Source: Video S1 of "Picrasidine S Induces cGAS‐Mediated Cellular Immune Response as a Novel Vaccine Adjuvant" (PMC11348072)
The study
The authors screen a library of about 6,800 small molecules for possible vaccine adjuvants, then test how one of them, the natural product picrasidine S (PS), acts on cultured cells and in immunised mice.

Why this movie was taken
It is part of the work on how cells respond to PS in culture. The text assigns Video S1 to bone marrow-derived macrophages (BMDMs), grown from mouse femur marrow with M-CSF for 5 days and then treated with PS. The usual dose in the paper is 10 µM, but the dose for this movie is not stated, nor is the exact moment of PS addition relative to the first frame. It appears to be a single-panel, greyscale transmitted-light movie with no fluorescent marker. The printed clock runs from 0:00:00 to 3:25:04 (read as h:min:s) over 240 frames, about 51 s apart if evenly spaced. Scale bar 35 µm. No untreated control is shown alongside.

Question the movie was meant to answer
Does the appearance of macrophages change during exposure to PS, and if so how, when and in which cells?

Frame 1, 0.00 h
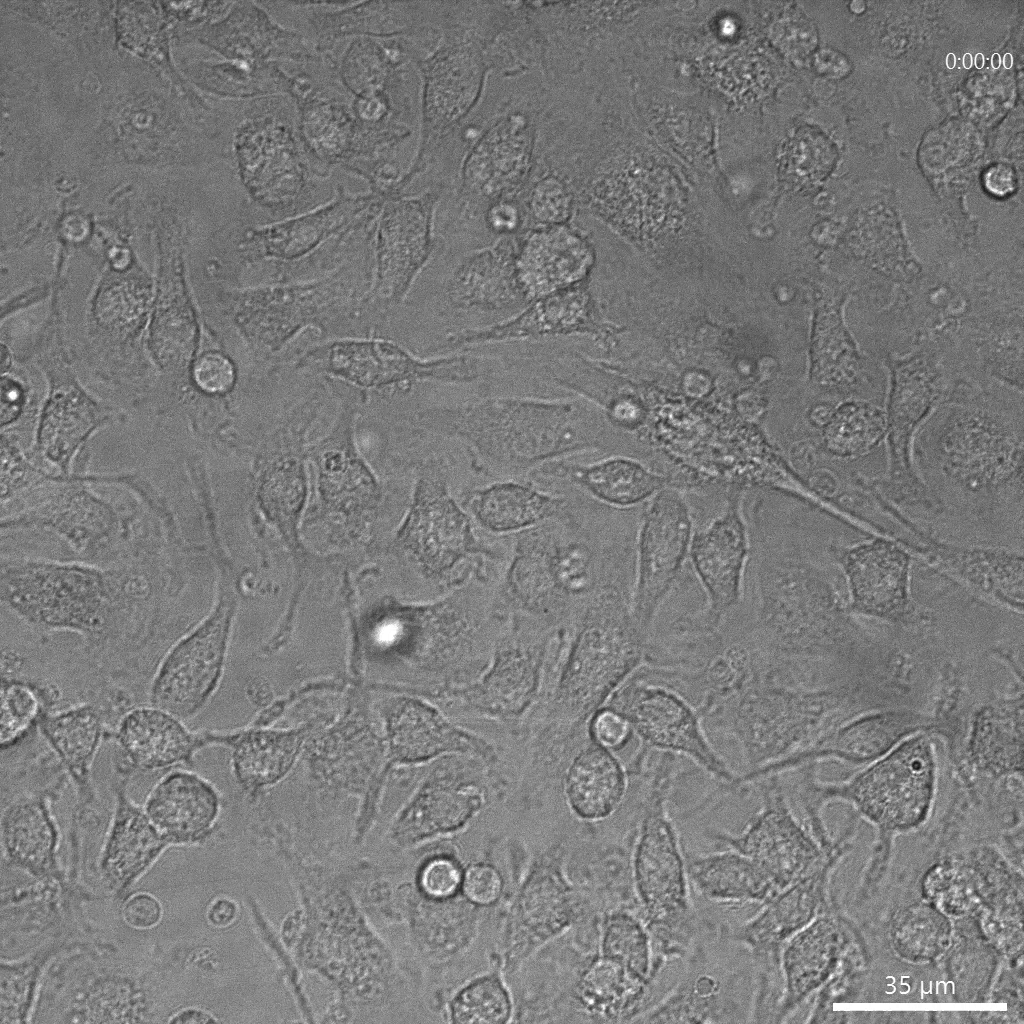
Bone marrow-derived macrophages carpet the dish here, adherent phagocytes that M-CSF has driven to differentiate from marrow progenitors and that it normally keeps alive. Such cells hold their shape by balancing actin-driven protrusion and adhesion against contractility, sample their surroundings by membrane ruffling, macropinocytosis and phagocytosis, and deliver what they take up to lysosomes. They also carry innate sensors that can start cytokine production or inflammatory cell death, which makes them a natural test of an adjuvant candidate. The experiment asks whether picrasidine S visibly disturbs this routine.

At this point most cells look intact and attached. Many are spindle-shaped or polygonal, drawn into long processes that reach neighbours, while others lie so flat that only their granular cytoplasm gives contrast. That granularity probably reflects vesicles, lysosomes and mitochondria, which unlabelled optics cannot separate. One very large, coarsely granular cell extends a thick, long process; it could be an unusually spread macrophage or a residual marrow stromal cell.

The culture is already mixed: a few small, round, refractile bodies sit on or between the spread cells, probably loosely attached, dying or dead cells, and some cells bear small spherical vesicles or blebs. Because the time of drug addition is unknown and no control is shown, these cannot be attributed to picrasidine S.

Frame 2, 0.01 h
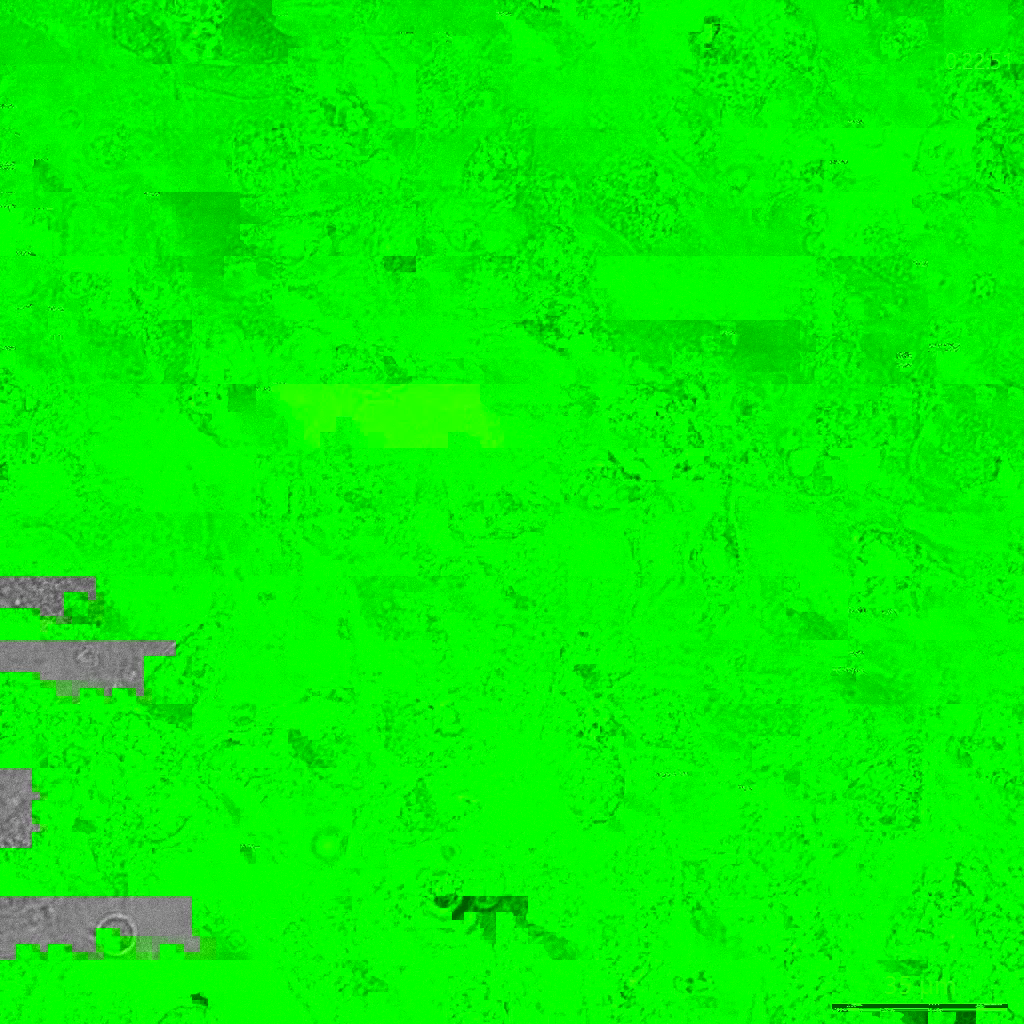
The macrophages' state cannot be read at this time point. The image failed to decode, so the uniform colour is not a fluorescent signal or a response to picrasidine S, and the blocky dark patches are not cells collapsing or disappearing. In the few fragments that survive, near one edge, there is still granular cytoplasm and a small, round, ring-edged body. That body seems a few micrometres from where a similar one lay before. It could be a loosely attached cell or cell remnant drifting in the medium, but misplaced image blocks could give the same result, so I would not count it as movement.

In about 51 s, macrophages can ruffle their membranes and shuttle vesicles, but none of that can be tested here. The mixed culture of mostly spread, attached cells with a few rounded bodies therefore remains the baseline, and any effect of the compound has to be judged from readable frames.

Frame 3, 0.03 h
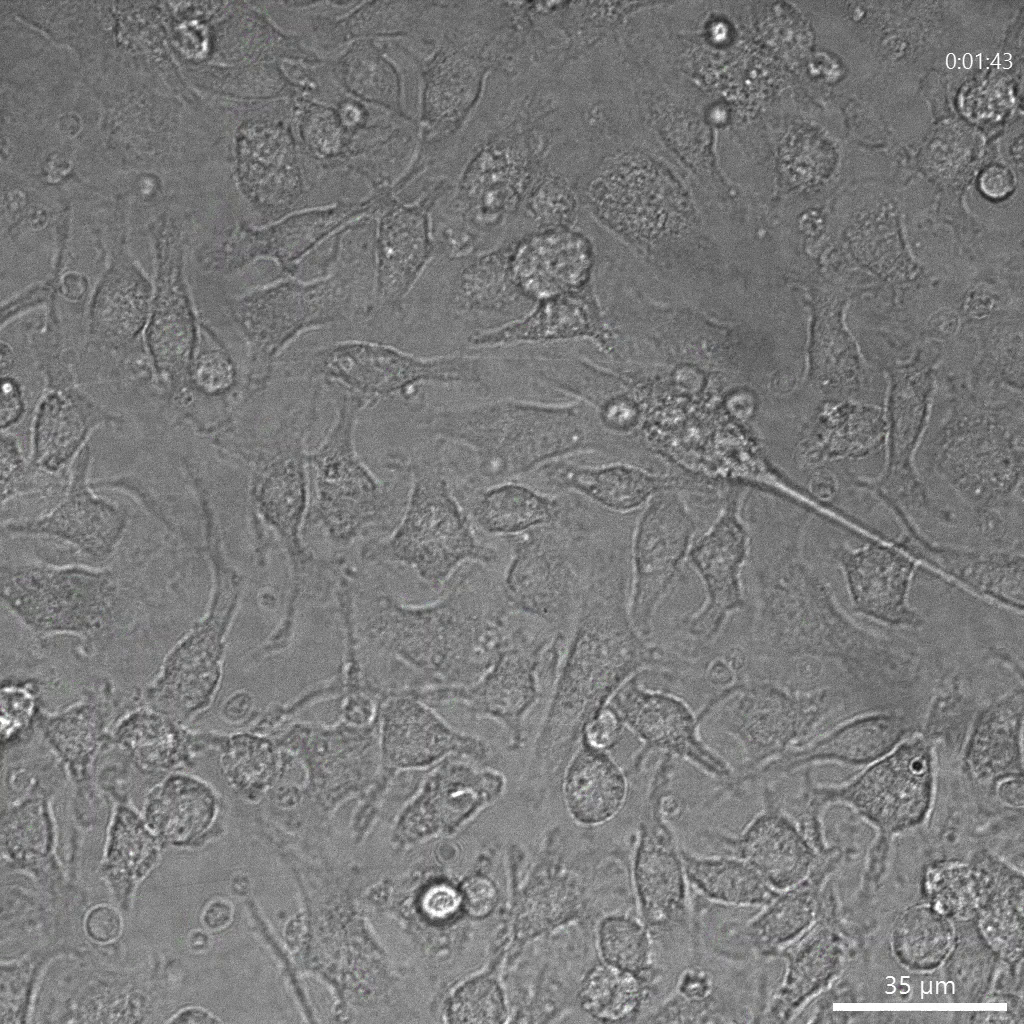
The macrophages are still attached and spread 1 min 43 s into the movie, with no sign of mass rounding, swelling or lysis. With the image readable again, spindle and polygonal cells still extend long processes toward neighbours, so the adhesions and cytoskeleton supporting those shapes are largely in place. The large, coarsely granular cell also keeps its thick process, and spherical bodies sit along its margin, either surface blebs or separate vesicles.

The ring-edged body near the lower left now lies about 3 µm from its place in the damaged frame. This makes passive drift of a loose cell or remnant more plausible, though not proven.

A few compact, granular cells rest among or on the spread ones, and one polygonal cell carries a dense, sharply edged inclusion. That could be phagocytosed material or a particle on its surface. These look like existing variation within the culture; no response to picrasidine S can yet be identified.

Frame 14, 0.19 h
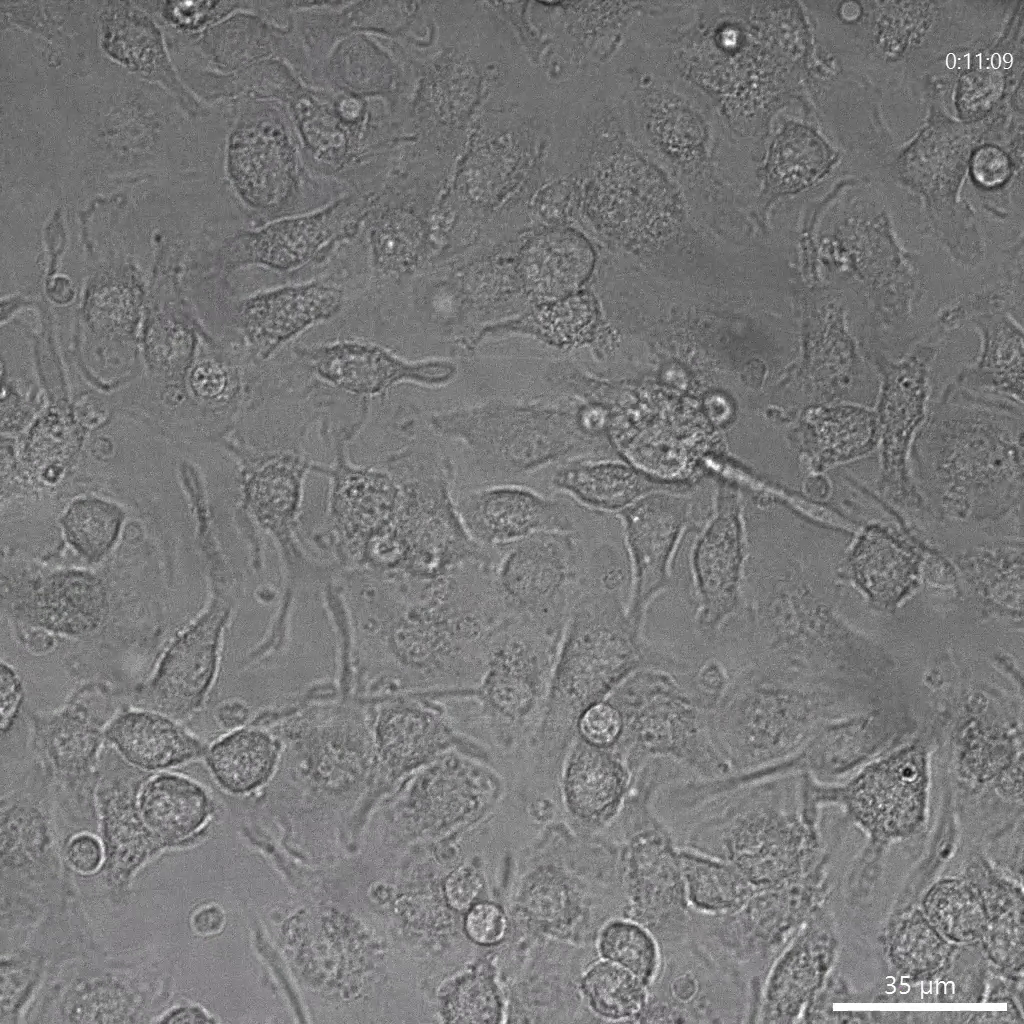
The macrophage layer is now losing its extended shapes cell by cell, with retraction and rounding in some cells and loss of outline in others. The large granular cell shows retraction best: within about five minutes its body rounds up while its process thickens, and at about 0.11 h the far end of the process comes into view as a free bulb that draws back toward a polygonal cell. Failure of distant adhesions while cortical tension persists would produce this. Other processes become blunt, club-ended or rod-like.

Beside a small flask-shaped cell that carries a refractile sphere, a neighbour holds a crisp, tapered outline until about 0.13 h, then by 0.16 h is a pale granular patch. Several other cells fade similarly, while some nearby keep sharp edges. Focus drift may contribute, but cannot easily explain such a mixture. These cells have probably flattened, since their granules stay in place and none swells first, although loss of membrane integrity cannot be excluded without a permeability dye. The timing fits a response to picrasidine S, but without a control, imaging stress remains possible.

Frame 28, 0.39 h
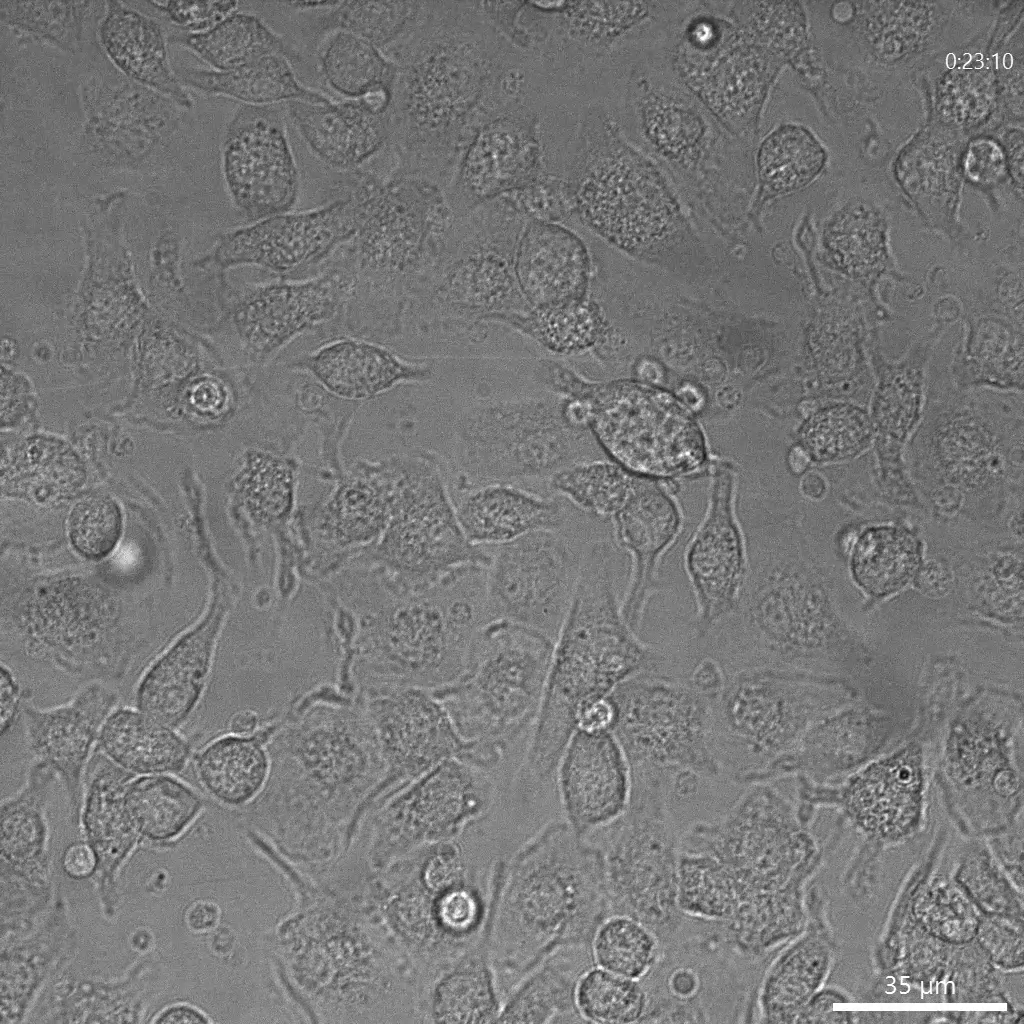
The macrophage layer is still remodelling, but some cells round up while others stay flat or spread, so this is not uniform collapse. The large granular cell loses roughly 25 µm of its process in under a minute, between 0.19 and 0.21 h. A short stub is left on its body, a bead lies on the strand's former course, and a new lobe sits on the polygonal cell the strand crossed. The strand therefore probably broke under tension between two anchors and recoiled both ways. The giant then draws in its stub more slowly. The polygonal cell becomes more compact, so some of the vesicle-like lobes on its margin are probably remains of the strand rather than its own blebs.

A spindle cell to the left of the giant shortens its club-ended tail, another polygonal cell becomes a smooth oval, and thin processes kink and bead. Elsewhere, broad granular cells now show scalloped or ruffled edges around thin cytoplasm, which makes flattening likelier than membrane failure for many of the faded cells. Altered adhesion and actomyosin tension, from picrasidine S or ordinary macrophage motility, could explain both behaviours, and no clear wave of lysis is visible.

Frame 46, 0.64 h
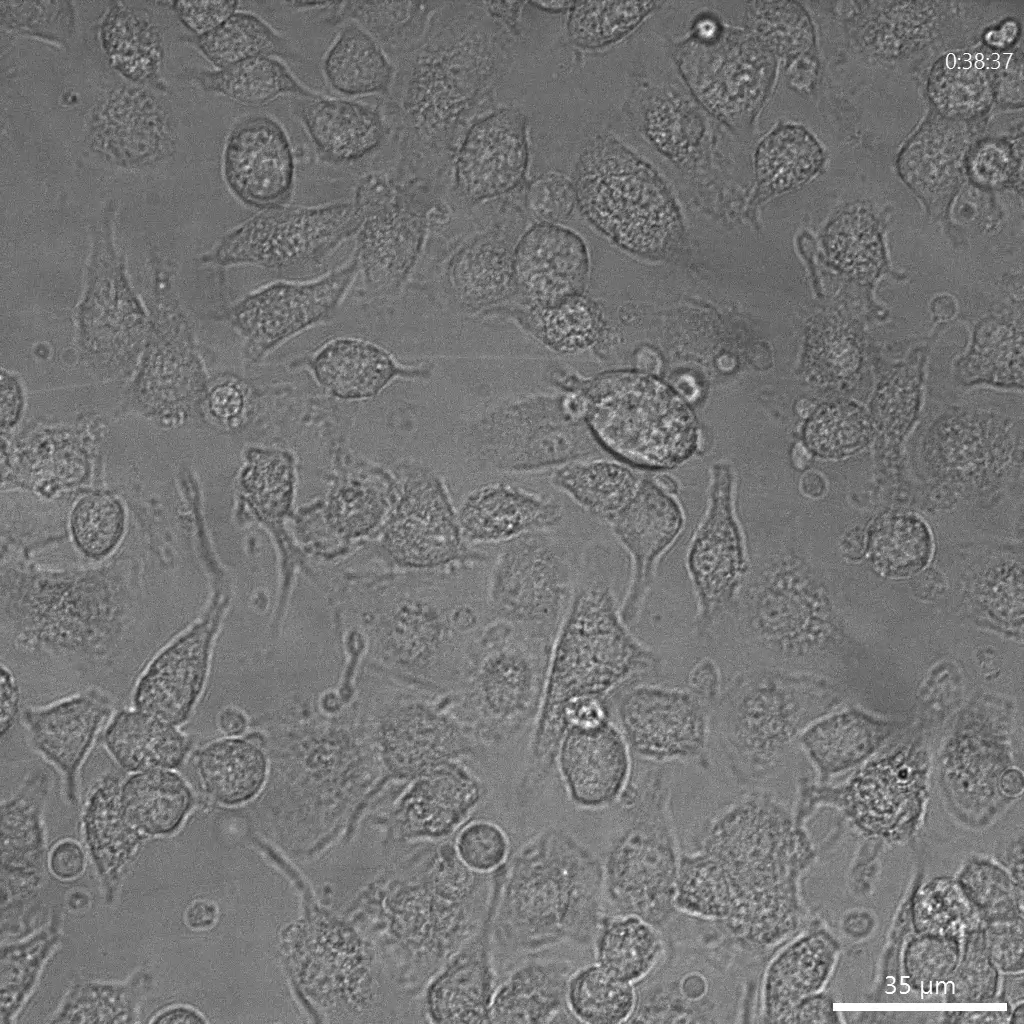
Many macrophages are losing their thin margins and becoming more compact, as expected when protrusion and adhesion weaken relative to cortical contraction. The large granular cell absorbs its remaining stub and becomes a smooth oval, and a spiky cell beside it rounds up. In the lower-left cluster, one round cell draws in its tail, while its flat neighbour sharpens into a tapered triangle by about 0.5 h. Several scalloped or ruffled edges have also faded, so much of the earlier flattening was probably temporary. Even so, some cells remain as pale granular patches with no clear border, while a teardrop-shaped cell at the top of that cluster keeps a long process.

Near the cluster, a kinked strand breaks up into a short, knobbed remnant, probably a retraction fibre or abandoned process. The ring-edged sphere that drifted across the dish in the first minutes lodged against the cluster and became refractile. It turns ring-edged again between about 0.57 and 0.59 h. Because it goes back to an earlier appearance, a change in height is more likely than membrane leakage. Picrasidine S remains a plausible cause of the retraction, without proof of widespread lysis.

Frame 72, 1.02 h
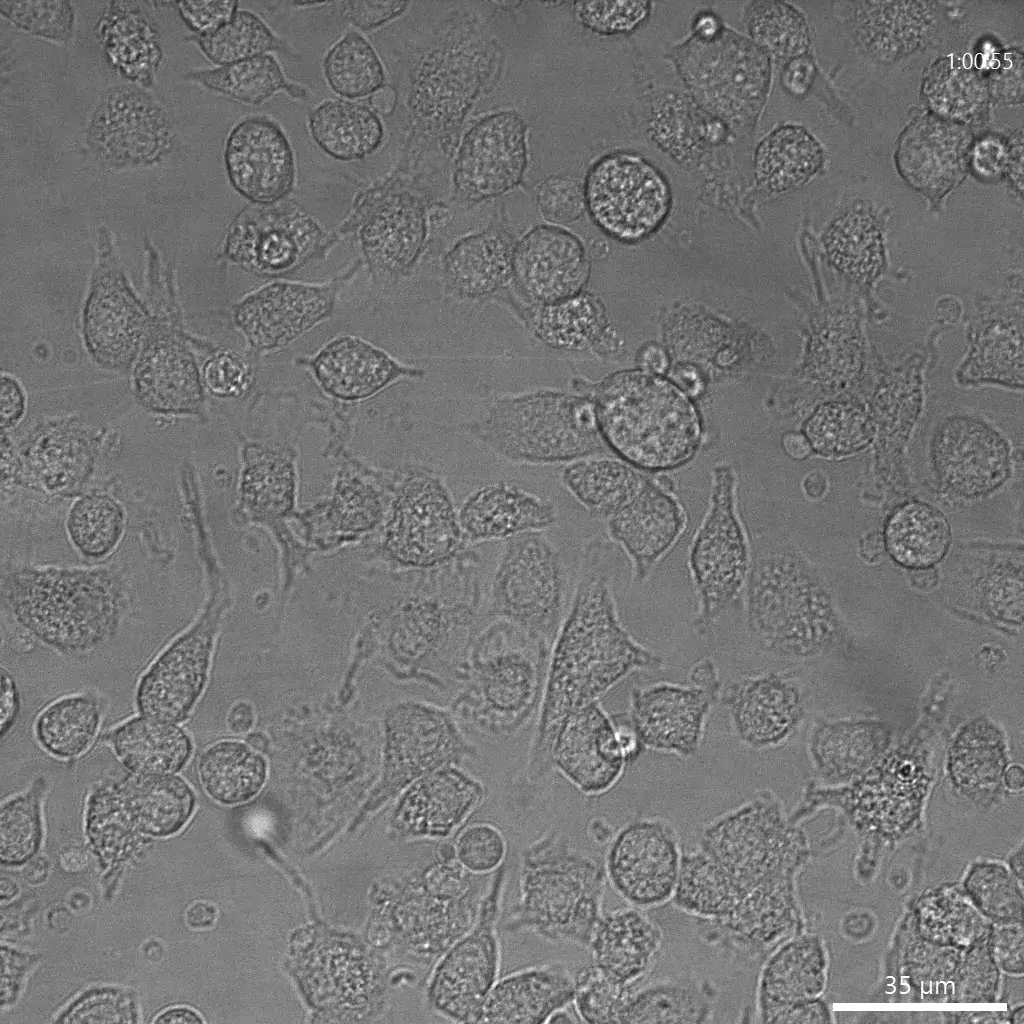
Rounding is spreading through the macrophages, and some cells that looked like dissolving remnants prove able to pull themselves together. Several pale, borderless granular patches, mainly toward the right and lower centre, become compact cells with clear outlines by 1.02 h. Lysed ghosts would not be expected to do this, so these cells were probably flattened and are now contracting. Other patches remain diffuse and unresolved.

The coarsely granular oval cell above the rounded giant shortens steadily and is a sharp-edged sphere, about 17 µm wide, by 0.89 h, while the lower-left triangular cell draws in its tail by about 0.83 h and then rounds. Loss of adhesion under continuing cortical tension fits both; mitotic rounding could explain an isolated case. The teardrop cell still holds its long process, so sensitivity or attachment varies.

A small refractile body appears at a spindle cell at about 0.67 h and stays there as the cell shortens; it may be bound or engulfed debris, but uptake is not shown. Another, on the flask-shaped cell below centre, instead shifts back and forth around its host between about 0.8 and 1.02 h, so it is probably on the surface and may be a small motile cell.

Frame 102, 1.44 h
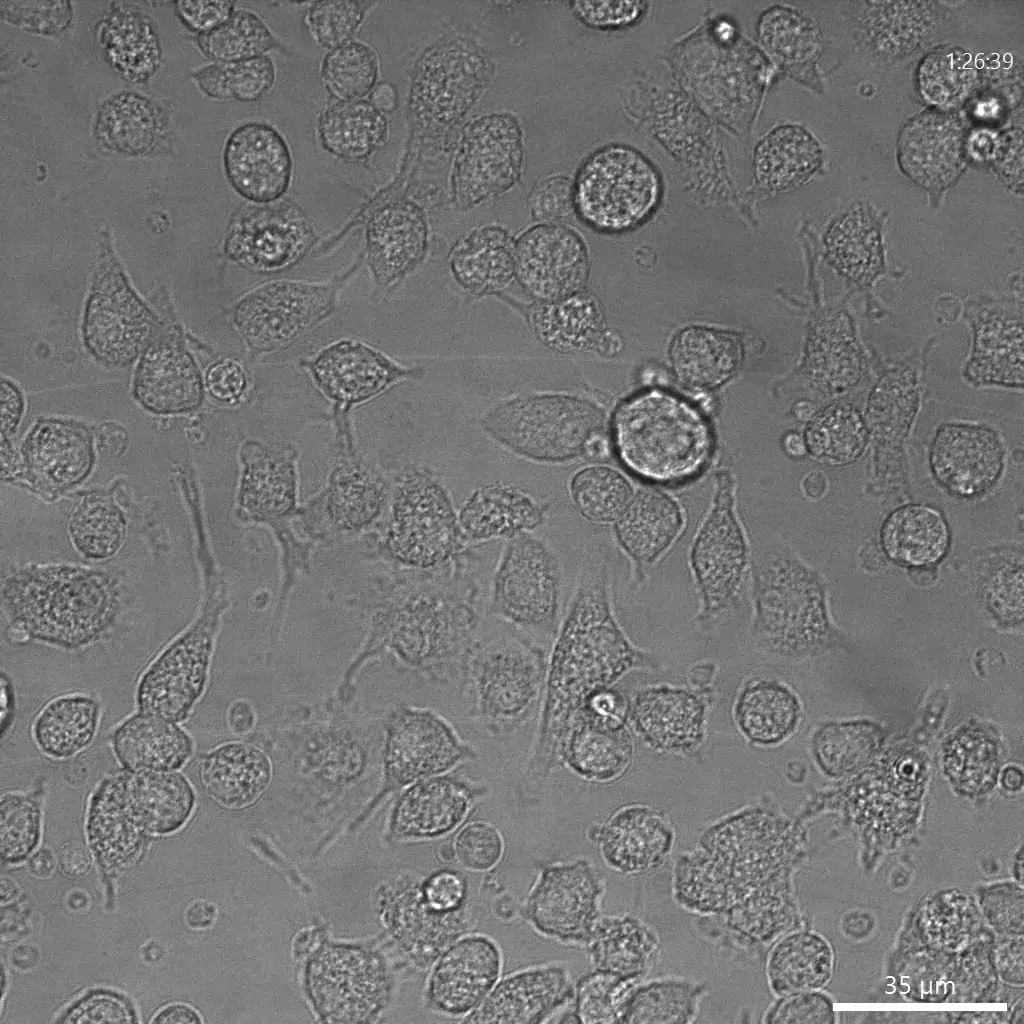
Contraction continues across the macrophages, with little sign of lysis. The giant cell, already stripped of its process, shifts about 3 µm between 1.02 and 1.07 h and goes from oval to nearly spherical, as if a remaining attachment let go. Its rim becomes much more refractile without clear widening, at about 20–22 µm across, so it is probably standing taller under cortical tension, rather than ballooning as in pyroptosis.

More pale patches gather into outlined cells, including the one just above the giant and another that becomes a smooth sphere toward the lower right. This strengthens the view that they were flattened, living cells. One patch near the top instead resolves into an elongated cell trailing a long process, so contraction does not always end in rounding.

Processes are lost in two ways: a lower-centre cell pulls in its tapered tail mostly between 1.16 and 1.23 h, while another, toward the lower left, thins the base of its process after about 1.16 h and by 1.44 h has left most of it as a rod, probably because the tip stayed attached. On a pale patch nearby, a small refractile cell becomes distinct by about 1.24 h. The teardrop cell still keeps its process. Picrasidine S could be weakening adhesion, but imaging stress remains an alternative.

